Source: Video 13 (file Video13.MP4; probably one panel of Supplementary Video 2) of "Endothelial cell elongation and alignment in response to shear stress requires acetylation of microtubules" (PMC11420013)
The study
The authors culture human endothelial cells, static or under laminar shear stress (20 dynes/cm2), perturb microtubule dynamics or microtubule acetylation with drugs or CRISPR, and examine cell shape and orientation.

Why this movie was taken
It belongs to a set of live recordings checking microtubule activity under the treatments. Cells are transfected with EB3-GFP (green), a marker of microtubule growth. Spinning disk confocal, single panel, one frame every 2 s for 2 min (61 frames), denoised. Scale bar 20 µm. No treatment label or clock is printed. The Supplementary Video 2 set covers DMSO, tubacin (HDAC6 deacetylase inhibitor), 5z-7-oxozeaenol (TAK1 inhibitor), and loss of HDAC6 or of the acetylase aTAT1, each without flow or after 48 h of flow. By file order this could be the static aTAT1-loss cell, but treatment and flow condition are unsure.

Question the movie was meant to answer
How does the EB3-GFP signal behave over time in this cell, where is it, and does it move?

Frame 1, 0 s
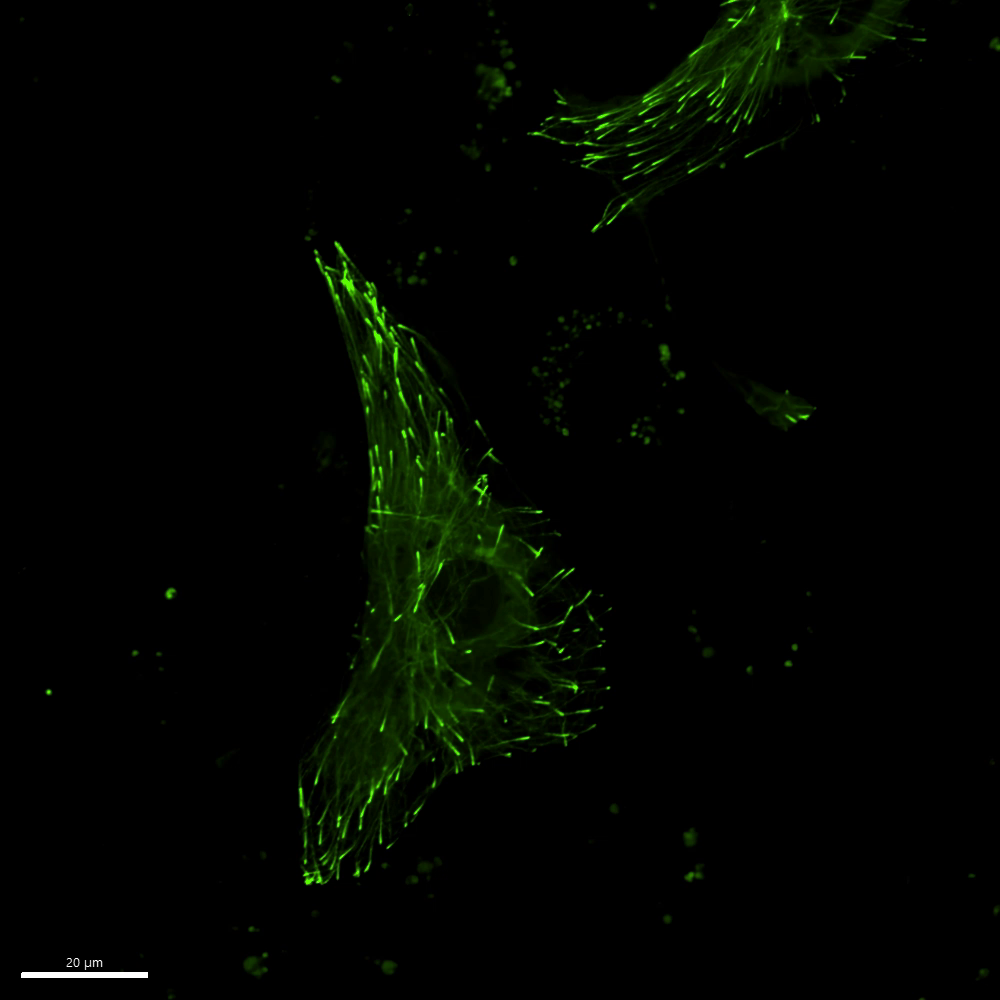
Endothelial cells build a polarized microtubule array whose minus ends are anchored at the centrosome, the Golgi or elsewhere in the cytoplasm, while plus ends explore the periphery. EB3 recognizes the GTP-like tubulin cap at a growing plus end and leaves as the lattice matures behind it, so each EB3-GFP comet marks a microtubule that is polymerizing; pausing or shrinking ends lose it. The study asks whether flow, TAK1, or the acetylation balance (aTAT1 adds acetyl groups to α-tubulin, HDAC6 removes them) alters this growth. This cell's treatment is uncertain, so it can't be assigned an effect here.

The central cell already has many growing ends: comets, mostly about 2–4 µm long, run along parallel bundles into its two tapered ends and fan out across the broad margin beside the nucleus, the dark oval. Most carry their bright head toward the edge and a fading tail toward the interior, which implies outward growth, though one frame cannot show motion. EB3 also faintly coats the lattice, probably because it is overexpressed. In the neighbouring cell, comets appear to radiate from a bright focus, probably the centrosome. The rings of dim granules are probably autofluorescent vesicles around the nuclei of untransfected cells.

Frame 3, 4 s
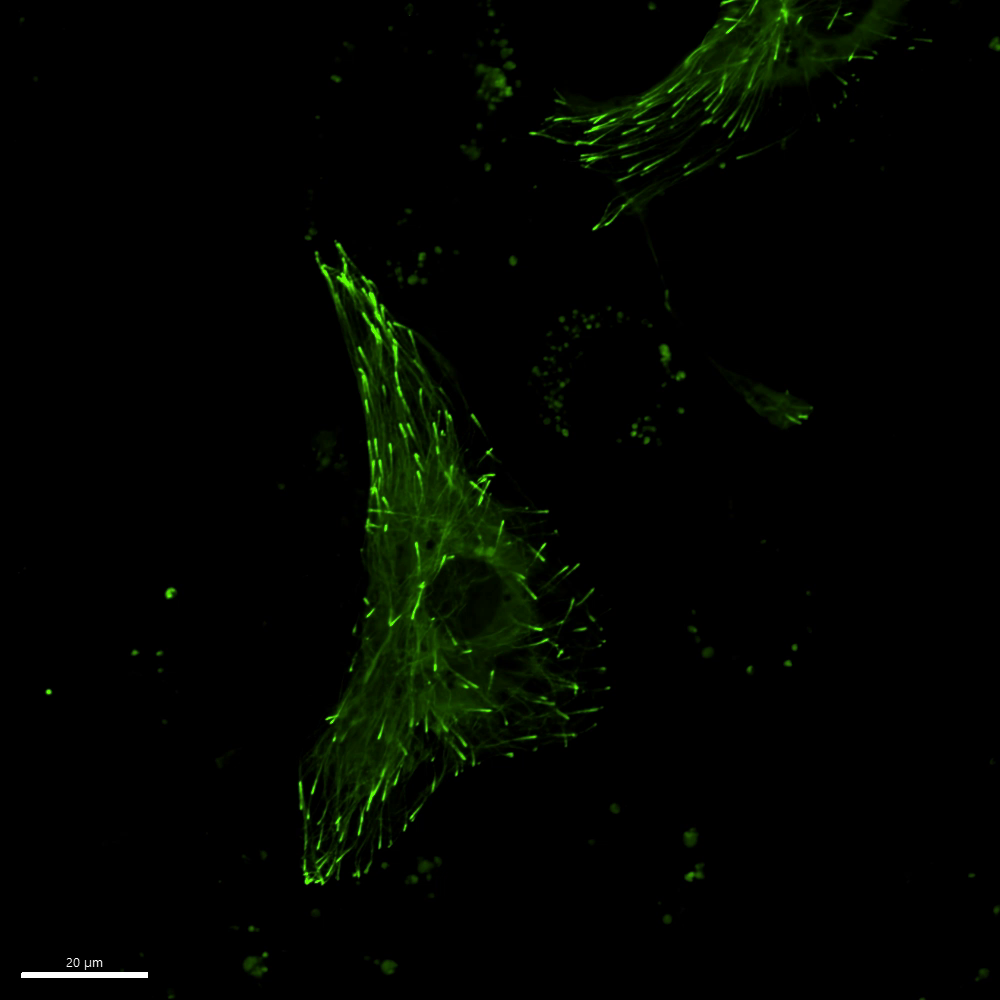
Microtubules in the central cell are polymerizing outward, which confirms the direction inferred from the comet shape at 0 s. At the broad margin beside the nucleus and along the bundle toward the upper tapered end, the comets I can follow advance about 1 µm, head first, in 4 s. That is roughly 0.25–0.3 µm/s, within the range reported for EB comets in other cultured cells. Long comets in the neighbouring cell advance similarly. Not all growth heads for the nearest edge: a comet just below the nucleus moves toward the upper end.

Several ends already at the margins stay in place or dim, especially along the far edge of the neighbour. They have probably slowed, paused or begun to shrink as they met the cortex, so their cap and EB3 were lost, though leaving the focal plane would look similar. The cell outlines hold still, so these shifts reflect turnover of ends within a stable shape, not migration.

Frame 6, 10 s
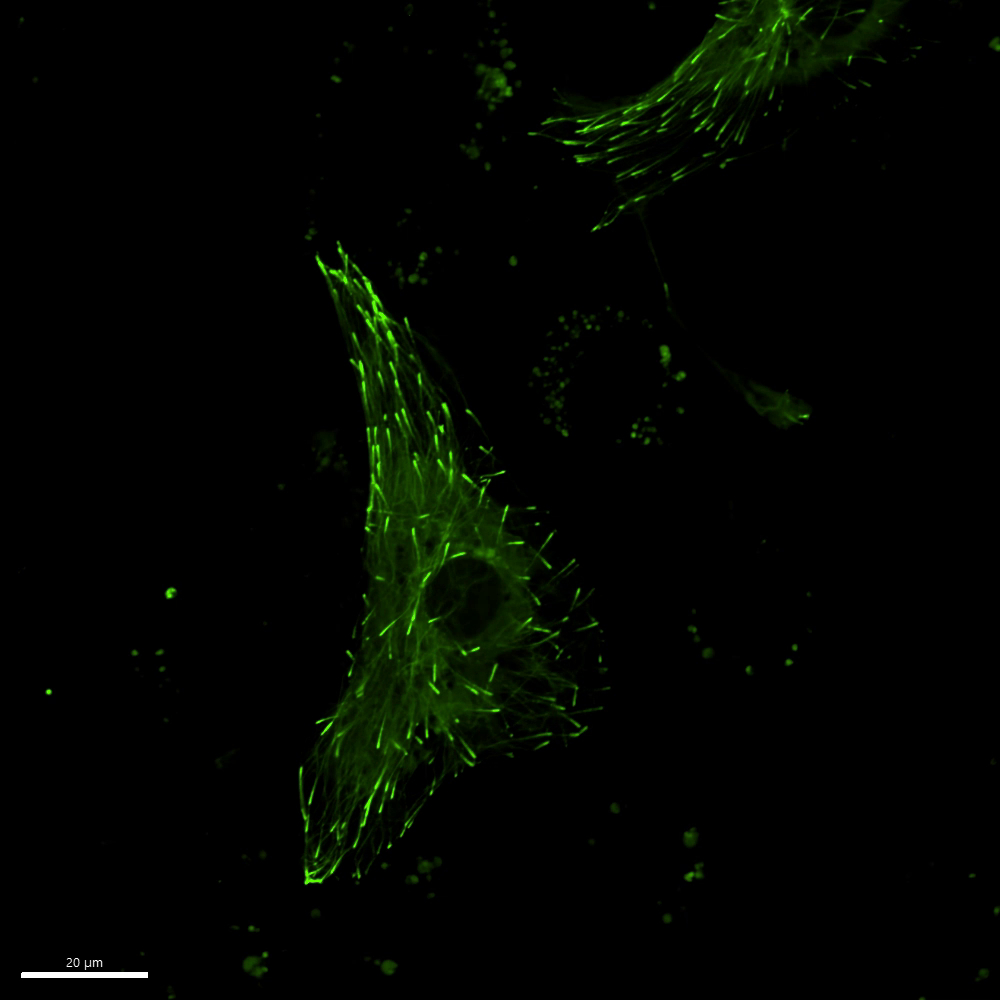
Microtubules keep polymerizing along sustained, mostly straight tracks. Several isolated comets advance about 2–3 µm in 6 s, roughly 0.4 µm/s, slightly faster than my estimate at 4 s. One grows steadily toward the upper part of the broad margin, and a long one beside the nucleus grows obliquely toward the opposite edge. In the bundle along the nucleus, plus ends move apart toward both tapered ends from an EB3-bright spot at the nuclear edge that stays put, so microtubules may start there. Another end extends along the upper nuclear rim, perhaps guided by the nucleus.

At the margins growth looks less persistent. Many ends at the outermost broad margin fade, as do most in the small patch joined to the neighbour by a thin strand. Cap loss would do this, but stationary granules brighten over the same seconds, so a slow focus shift probably adds to the fading at the thin margin. The tips of the tapered ends stay EB3-rich although nothing extends past them, probably because arriving ends replace those that stop, or because some linger there while still growing slowly. The cell outline remains steady.

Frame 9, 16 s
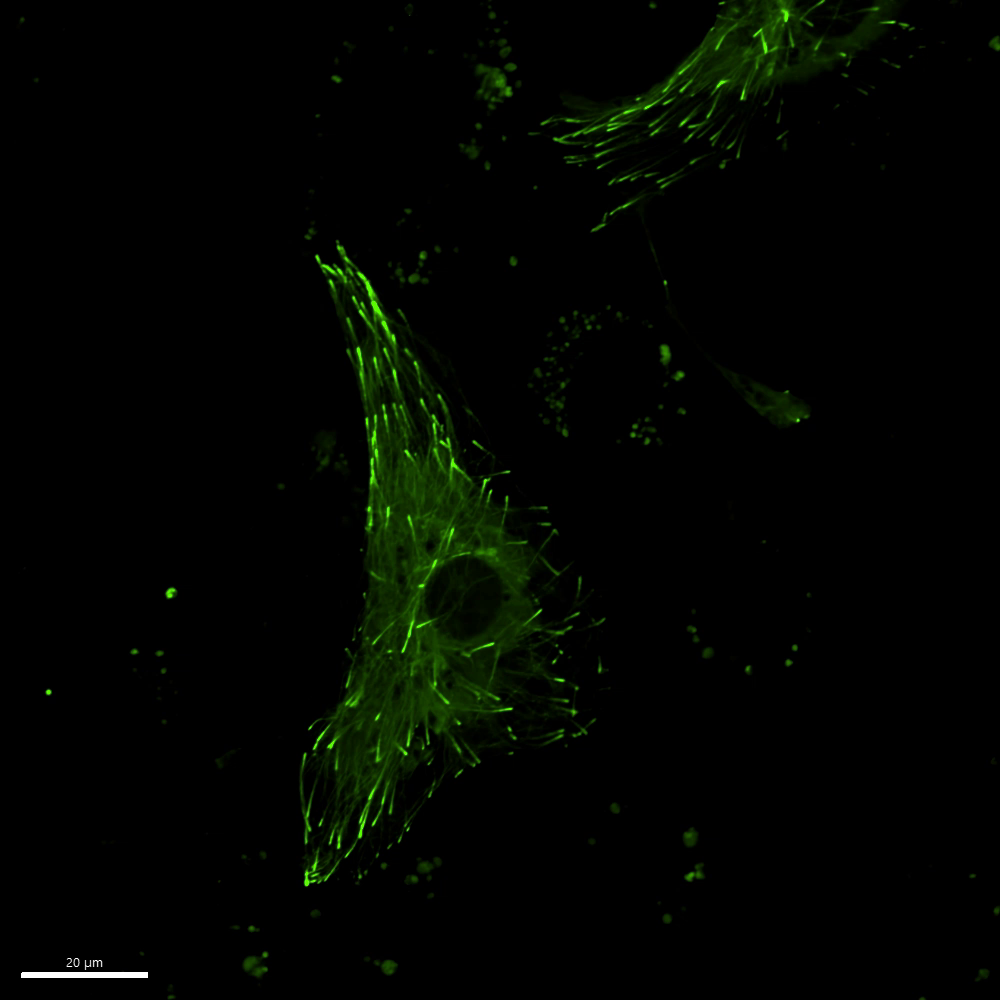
Growth continues at an unchanged pace, but interior plus ends now differ in fate. Several persist: the long comet at the nuclear side facing the lower tapered end advances nearly 3 µm in 6 s, and two beneath the nucleus run about 2 µm toward the broad margin, roughly 0.35–0.45 µm/s. Such steady, straight runs fit tubulin addition at a lasting cap.

Others stop well short of the cortex. A comet just below the nucleus stays in place and fades over 4–6 s, and the one on the upper nuclear rim dims without clearly advancing, so guidance by the nucleus gains no support. Caps are probably lost here too, so contact with the edge cannot be the only cause of stopping, although ends may have left focus.

At the broad margin, one end still grows about 2.5 µm along the edge while neighbours fade, so arrival there does not always end growth. The tapered tips stay EB3-rich and the outline remains fixed.

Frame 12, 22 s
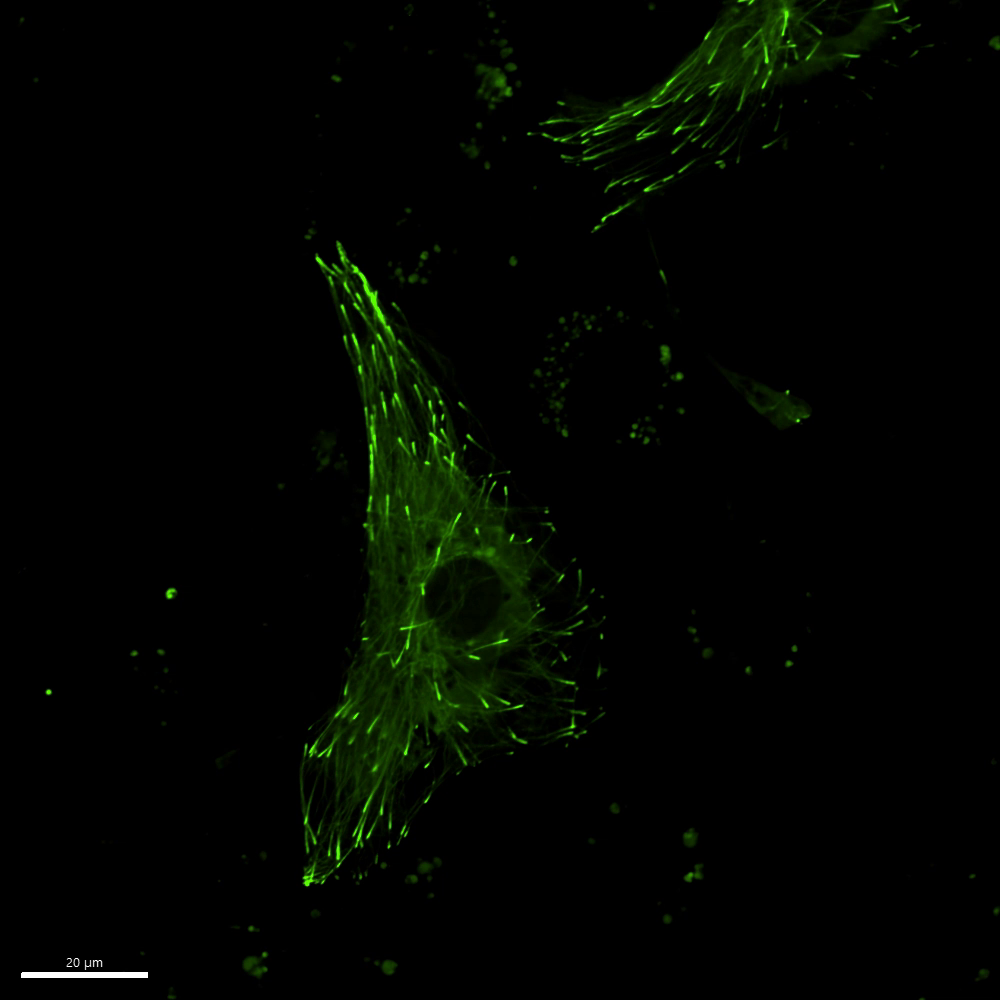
Microtubule growth continues at the same pace, while many plus ends at the margin dim. At the broad margin several comets shrink to small dots at nearly the same place, including one of a horizontal pair above the nucleus, leaving only faint lattice behind. Comet length reflects growth speed and cap lifetime, so these ends have probably slowed and lost EB3, although the slow focus shift also weakens signal at this thin edge.

Interior ends remain persistent and are not confined to the cell's long axis. One beside the nucleus crosses the bundle sideways, advancing about 2.5 µm in 6 s (0.4 µm/s), and another climbs a similar distance toward the upper end. The long comet aimed at the lower end advances about 2 µm but dims late. From 20 s, a new end starts at the fixed bright spot on the nuclear edge and grows down along the nucleus, which strengthens the case for a starting site there.

Between the broad margin and the upper taper, a comet with a long, bent tail grows along the concave edge toward the taper, so the cell border probably redirects some microtubules rather than stopping them. The tips stay EB3-rich and the outline holds.

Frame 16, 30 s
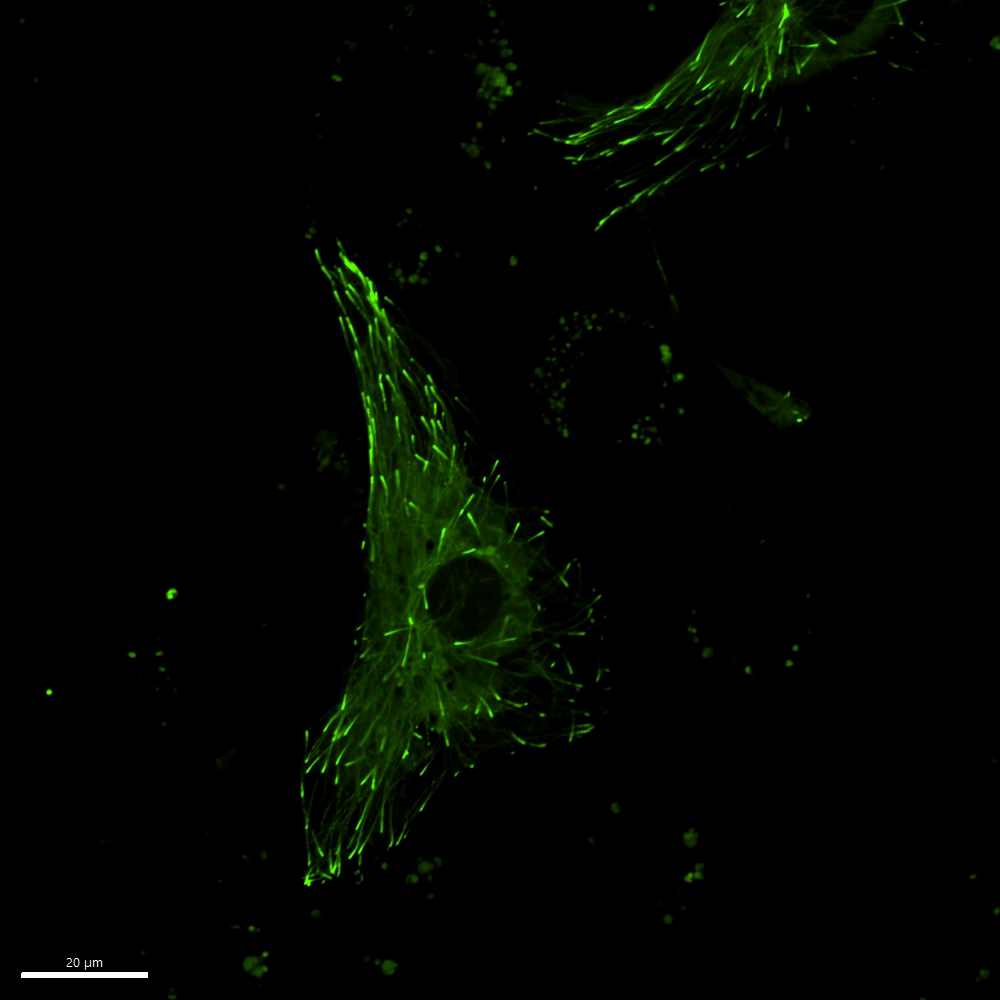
Microtubules keep polymerizing at an unchanged pace, and interior ends grow past one another without stopping. Above the nucleus, one comet climbs toward the broad margin and another toward the upper taper; each advances about 3.5 µm in 8 s (0.45 µm/s) and their tracks now cross, with both EB3 caps still present. Another comet follows several micrometres behind the first along nearly the same line, probably because older microtubules there guide new growth. The end crossing the bundle sideways continues more slowly, about 0.3 µm/s, as does the end leaving the bright spot beside the nucleus.

A new comet appears at the upper nuclear rim from about 26 s and lengthens along it. Guidance by the nucleus is therefore plausible again, though one short run cannot establish it.

In the thin strand, one end grows about 2 µm toward the neighbour in 8 s (0.25 µm/s). A second appears part-way along the strand at about 22 s and follows it, gaining about 2.5 µm. No comet is seen reaching that point from the patch, so this microtubule probably starts, or is rescued, within the strand. The tapered tips stay EB3-rich and the outline holds.

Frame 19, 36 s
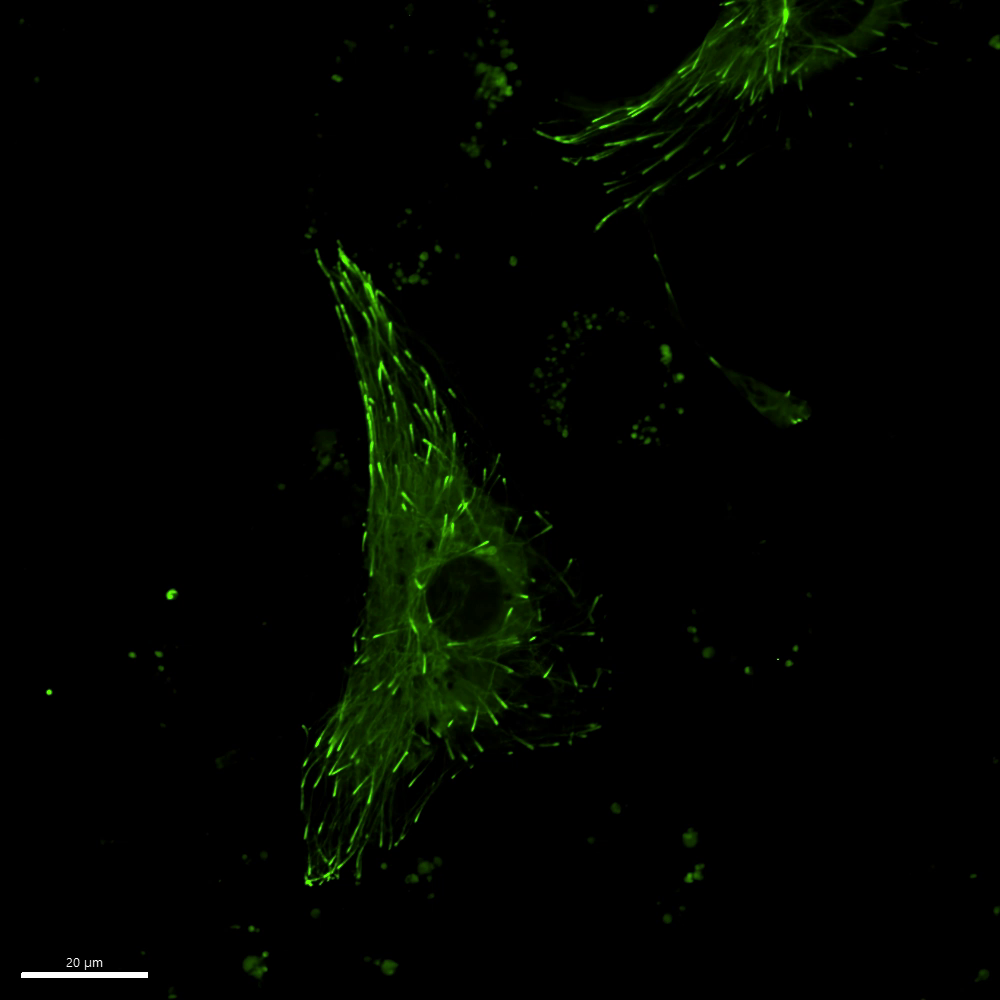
Microtubules in the thin strand keep growing toward the neighbour. The leading end gains about 1 µm in 6 s and dims as it goes, while the second, which started within the strand, gains about 2 µm (0.3 µm/s). A brightening comet at the patch's tapered end advances the same way from 32 s, by about 1.5 µm. Some minus ends therefore probably sit in the patch and others in the strand itself, away from the neighbour's bright focus. Which cell owns the patch remains uncertain.

In the central cell, the comet on the upper nuclear rim grows about 2.3 µm (0.4 µm/s) but leaves the rim on a straight tangent, so the nucleus does not hold it along its curve. A comet below the nucleus advances 2.5 µm toward the broad margin, while the sideways-growing end continues at about 0.3 µm/s. The tapered tips stay EB3-rich and the outline holds.

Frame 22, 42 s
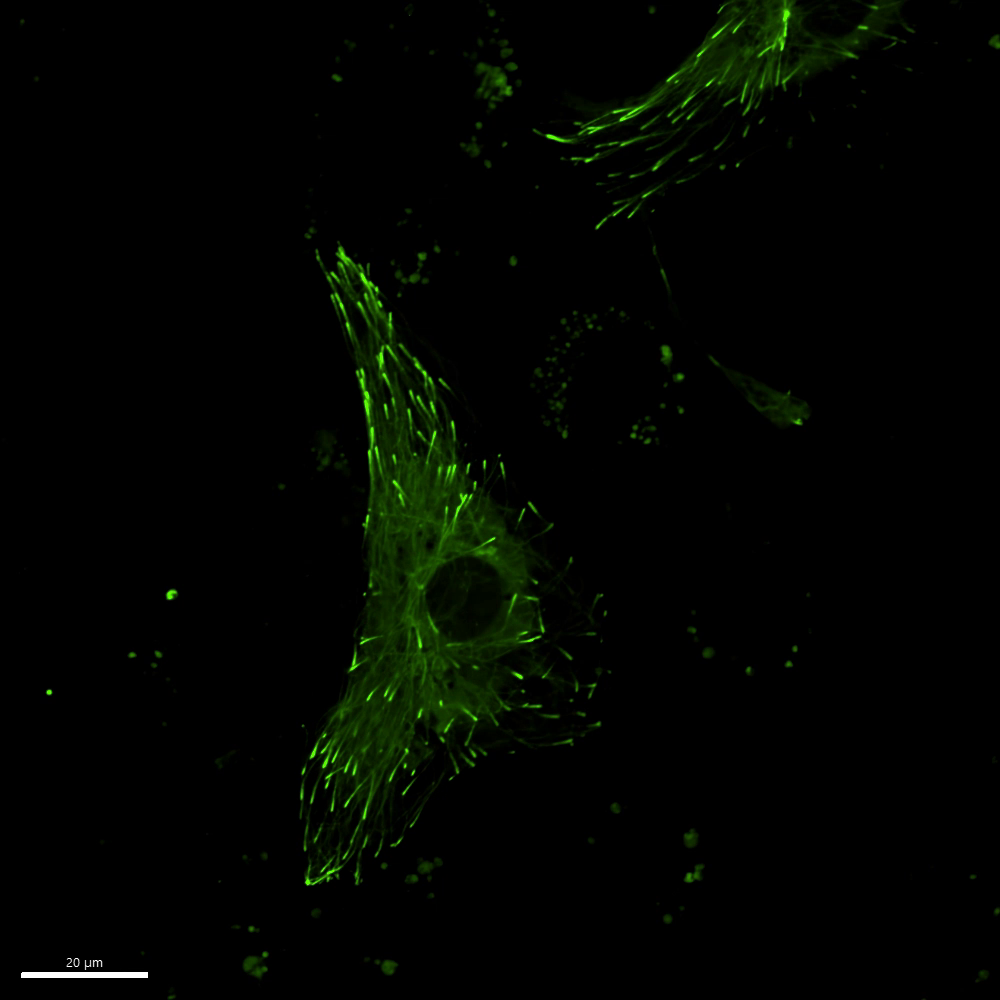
Microtubule growth continues overall, but individual ends are changing pace. The comet that left the upper nuclear rim slows from about 0.4 to 0.2 µm/s while keeping a bright cap and a straight course. Slowing can therefore come without immediate cap loss, and far from the edge. The sideways-growing end covers another 2 µm to reach the cell's long, straight border and is still EB3-positive there.

Beside the nucleus, on the broad side, one end climbs about 2.4 µm while another grows down a similar distance toward a third emerging from below the nucleus. Plus ends here run in several directions, so this region lacks the taper's parallel order. Along the concave upper margin, one comet advances about 3 µm toward the border.

In the thin strand, the second EB3-positive end moves a further 2.3 µm toward the neighbour (nearly 0.4 µm/s), so growth that began part-way along the strand is persistent. The comet at the patch's taper dims almost in place, so it probably stalled. The outlines hold.

